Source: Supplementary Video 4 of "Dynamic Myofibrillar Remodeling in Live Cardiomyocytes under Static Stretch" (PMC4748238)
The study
The authors culture single neonatal rat ventricular cardiomyocytes in collagen-coated microgrooves on an elastic PDMS membrane, apply a sustained 6% stretch in one direction, and image the living cells for up to 4 h to follow their myofibrils.

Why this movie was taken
It belongs to the lateral stretch experiments, in which the grooves, and so the aligned myofibrils, lie perpendicular to the stretch. The greyscale signal is label-free second harmonic generation (SHG) from sarcomeric myosin filaments; Z-discs are not visible with this method. Each image is a single focal plane, reconstructed from the diastolic phase so that beating does not blur the striations. It is a single-panel view of a small region of one cell. Images were taken every 10 min; the printed clock, apparently hours:minutes after stretch began, runs from 01:40 to 02:40. Yellow arrows were added by the authors to mark positions of interest. No scale bar is visible in the frames shown.

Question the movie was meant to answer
Does the arrangement of sarcomeres in this region change during sustained lateral stretch, and if so how, when and where?

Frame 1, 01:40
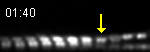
Two closely packed myofibrils, or two branches of one, run along the groove in this heart cell, and each bright band is an A-band, the stack of aligned myosin thick filaments at the centre of a sarcomere. The dark gaps hold the actin-rich I-bands and the unseen Z-discs. In each beat, myosin heads pull actin inward from both sides, while Z-discs, titin and costameres keep the sarcomeres in series and pass force to the membrane and substrate. Here the stretch acts across the myofibrils, so it widens the cell rather than directly lengthening its sarcomeres. The question is whether the cell responds by remodelling them, for example by inserting, removing or realigning sarcomeres.

After 100 min of stretch, the striations are regular, so the contractile lattice is still well ordered. On one side of the arrow the A-bands are broad, strong and slanted, suggesting that neighbouring myofibrils are laterally joined but slightly out of register. Toward the other side they separate into two thinner strands. The arrowed A-band and the next one lie at this transition and give weak signal, probably because they contain fewer or less ordered thick filaments, although a strand tilting out of the focal plane would also dim them. One frame cannot show whether stretch caused this.

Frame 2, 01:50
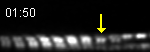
The myofibrils hold their sarcomere order over these 10 min. The same A-bands can be followed one for one with nearly unchanged spacing, so no sarcomere has visibly been added or lost, and the slanted register between the joined strands persists. Any remodelling along the myofibril is therefore slower than this, even though the cell is beating throughout.

What shifts is how ordered myosin is spread across the bundle. In the joined A-bands leading up to the arrow, the edge on the side of the lower strand moves outward by about a tenth of a sarcomere length, while the far end of the joined region does not move. In one of these bands the lower half dims as it spreads. Thick filaments could be loosening sideways here, but a slight tilt in a single plane would also spread signal this way. The last upper A-band beyond the arrow brightens by about a third with no change in its neighbours' order, which shows how far signal can swing between images.

The arrowed A-band and its neighbour remain weak, and only a very shallow dip marks off a faint lower part beneath the arrow. The neighbour now looks more slanted, spanning the step between the two alignments, perhaps a mismatch in the lattice that could later be rearranged.

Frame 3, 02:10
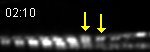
The two myofibril strands now look more like a fork that is opening lengthwise. On the joined side, the newly arrowed A-band loses about a quarter of its peak signal and grades from a stronger upper part into a weaker lower part, without a clear gap. The junction may therefore be moving one sarcomere into the joined region. Beyond the first arrow, the next A-band thins to its upper part, and the faint lower band already beneath it becomes brighter and better separated. One sarcomere farther along, the upper strand's A-band falls to little more than half its former brightness, so the upper strand changes as well as the joined bundle.

All the A-bands can still be matched one for one, so none has visibly been inserted in series. A possible mechanism is loosening of the lateral links between myofibrils, as sideways stretch pulls them apart; in muscle generally, desmin interlinks neighbouring myofibrils at their Z-discs (PMC5431221). Splitting would provide parallel strands that could later thicken.

In several broad A-bands, signal shifts toward the lower half. Because this runs through much of the joined region at once, tilt or focus probably contributes there, and the same effect could contribute to dimming at the fork.

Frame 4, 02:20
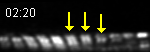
The junction between the two myofibril strands may be involving one more sarcomere of the joined region. The newly arrowed A-band loses about a fifth of its peak brightness but is still a continuous slanted band, and its total signal hardly falls, so its thick filaments have probably spread or lost compact order rather than disappeared. Two unmarked A-bands deeper in the joined region lose at least as much peak brightness, again with no loss of total signal, so this dimming alone does not show that the fork has advanced.

The middle arrowed A-band recovers little: its upper part is slightly brighter, while its lower part fades. The lower row also fades beneath the first arrow and for two sarcomeres beyond it, by about a third, although its farthest A-band stays bright. Such a fade along a stretch of strand fits a local tilt out of the plane better than loss of myosin. Even so, a shallow gap now sets off the lower part beneath the first arrow.

At the first arrow, a faint extra layer now lies above the main A-band, level with the upper strand beyond it. That makes pure splitting less certain: the upper strand may be extending back along the older myofibril, using it as a template for new thick filaments. The upper edges of the other arrowed bands also sit slightly farther out, but so do unmarked neighbours, so tilt or focus probably contributes.

The A-bands still match one for one, so any remodelling is lateral, with no visible insertion in series.

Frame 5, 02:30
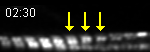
The lower myofibril strand now stands apart from the upper one beneath the middle and first arrows, and the third arrowed sarcomere, a single slanted band 10 min ago, is beginning to divide. The middle A-band has a compact, brighter upper part and a separate lower band, with a dim gap between them. In the third, only a shallow notch marks off a lower lobe. The lower bands line up into a periodic row that continues beyond the arrows, and around the fork its outer edge lies farther out than at any earlier time. Sideways stretch has probably loosened the lateral links while each strand kept its own thick-filament order.

Much of the row's sudden clarity is a recovery from its fade at 02:20, and the lower halves of several joined A-bands brighten too. Part of the change may therefore come from focus or tilt exposing a strand already there.

The faint layer above the first arrowed A-band has not persisted, which weakens my earlier idea that the upper strand was extending backward. Beyond the arrows, though, thin double layers remain above the lower row, so the upper strand may itself be subdivided. The A-bands still match one for one along the myofibril, with no visible insertion in series.

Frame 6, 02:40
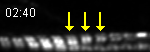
The fork between the two myofibril strands deepens in place without clearly taking in another sarcomere. The third arrowed A-band, only notched at 02:30, now has a distinguishable lower lobe, and the gaps beneath the middle and first arrows are darker relative to the lower bands. The next joined sarcomere stays a broad, slanted and bright band, but its lower edge keeps spreading outward with its neighbours. Because the gaps have deepened across two images, a lasting lateral rearrangement is more likely than flicker, though a slow tilt would also persist. The lateral links have probably loosened locally, while titin and the M-band keep thick filaments ordered within each strand.

The faint layer above the first arrowed A-band is back, level with the upper strand beyond it, where the double layers are also clearer. It may be a thin bundle of thick filaments close to the detection limit, either subdividing from the upper strand or drifting through focus.

Over this hour, then, the visible change is sideways. Around the fork the bundle's lower edge has moved outward by roughly a quarter of a sarcomere length, while its upper edge there and the far end of the joined region have hardly moved. The A-bands still match one for one and none is visibly added in series. Without an unstretched comparison here, stretch remains the probable rather than proven cause.

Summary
Myosin thick filaments stack into A-bands, and Z-discs, titin and costameres link sarcomeres in series and couple their force to the cell edge. Here the stretch acts across the myofibrils, loading mainly the lateral links between them. At 01:40 the cell holds a broad, slanted, joined bundle that leads into two thinner strands, with faint lower signal, not yet set apart, at the first arrowed sarcomere. At 01:50 the order is almost unchanged, but the bundle's lower edge has begun to spread outward. By 02:10 and 02:20 the next two A-bands toward the joined region have dimmed in turn, though the second is still continuous and the lower row itself fades at 02:20. At 02:30 separate lower A-bands lie beneath the first and middle arrows and the third is notched; at 02:40 all three gaps are deeper while the next sarcomere remains joined. The fork thus extended by about two sarcomeres, with no visible addition in series. The links probably loosened, leaving each strand's lattice intact.

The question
Partly. The sarcomere arrangement does change, sideways and stepwise, starting at the existing branch and moving into the joined bundle. The clearest evidence is 01:50 against 02:30 and 02:40: gaps appear and deepen, and the lower edge has moved out by roughly a quarter of a sarcomere length near the fork over the hour, but hardly at all at the far end of the joined region. Dimming is weaker evidence, because unmarked A-bands dim as much between single images. Longitudinal splitting fits well, since the second and third arrowed A-bands keep roughly their total signal as it divides into two rows, although the brightest areas are saturated in the early images. I cannot exclude new lower sarcomeres being assembled one by one along the older myofibril as a template, filaments shifting between neighbouring strands, or a hidden strand tilting gradually into focus. Branched myofibrils are normal in cardiac muscle (PMC7381600), and a review of skeletal muscle growth found no direct evidence of one myofibril splitting in two (PMC7408414). With one focal plane, no Z-disc signal and no unstretched control here, neither mechanism nor cause is settled.

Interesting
First, the change advances sarcomere by sarcomere from the branch, as if each released link loads the next. Confidence is moderate for the order and low for the mechanism. Tagged desmin or α-actinin with z-stacks, and lowered desmin, would test whether link loss precedes separation.

Second, two sarcomeres beyond the first arrow, an upper A-band that was single and bright at 01:50 has lost nearly half its peak signal by 02:10 and recovers only briefly at 02:20. Thin double layers occupy this stretch by 02:30 and 02:40, while the farthest upper A-band stays bright. The strand may be subdividing again or exchanging myosin locally. Confidence is low, since focus could do this; z-stacks with photobleaching recovery of tagged myosin would separate the two.

Third, the joined A-bands stay slanted, so neighbouring myofibrils run slightly out of register, and the slant stops near the fork. Shear at this mismatch could make it a weak point. The slant is clear, but its role is a guess; comparing slanted and straight bundles, with and without stretch or beating, would test it.

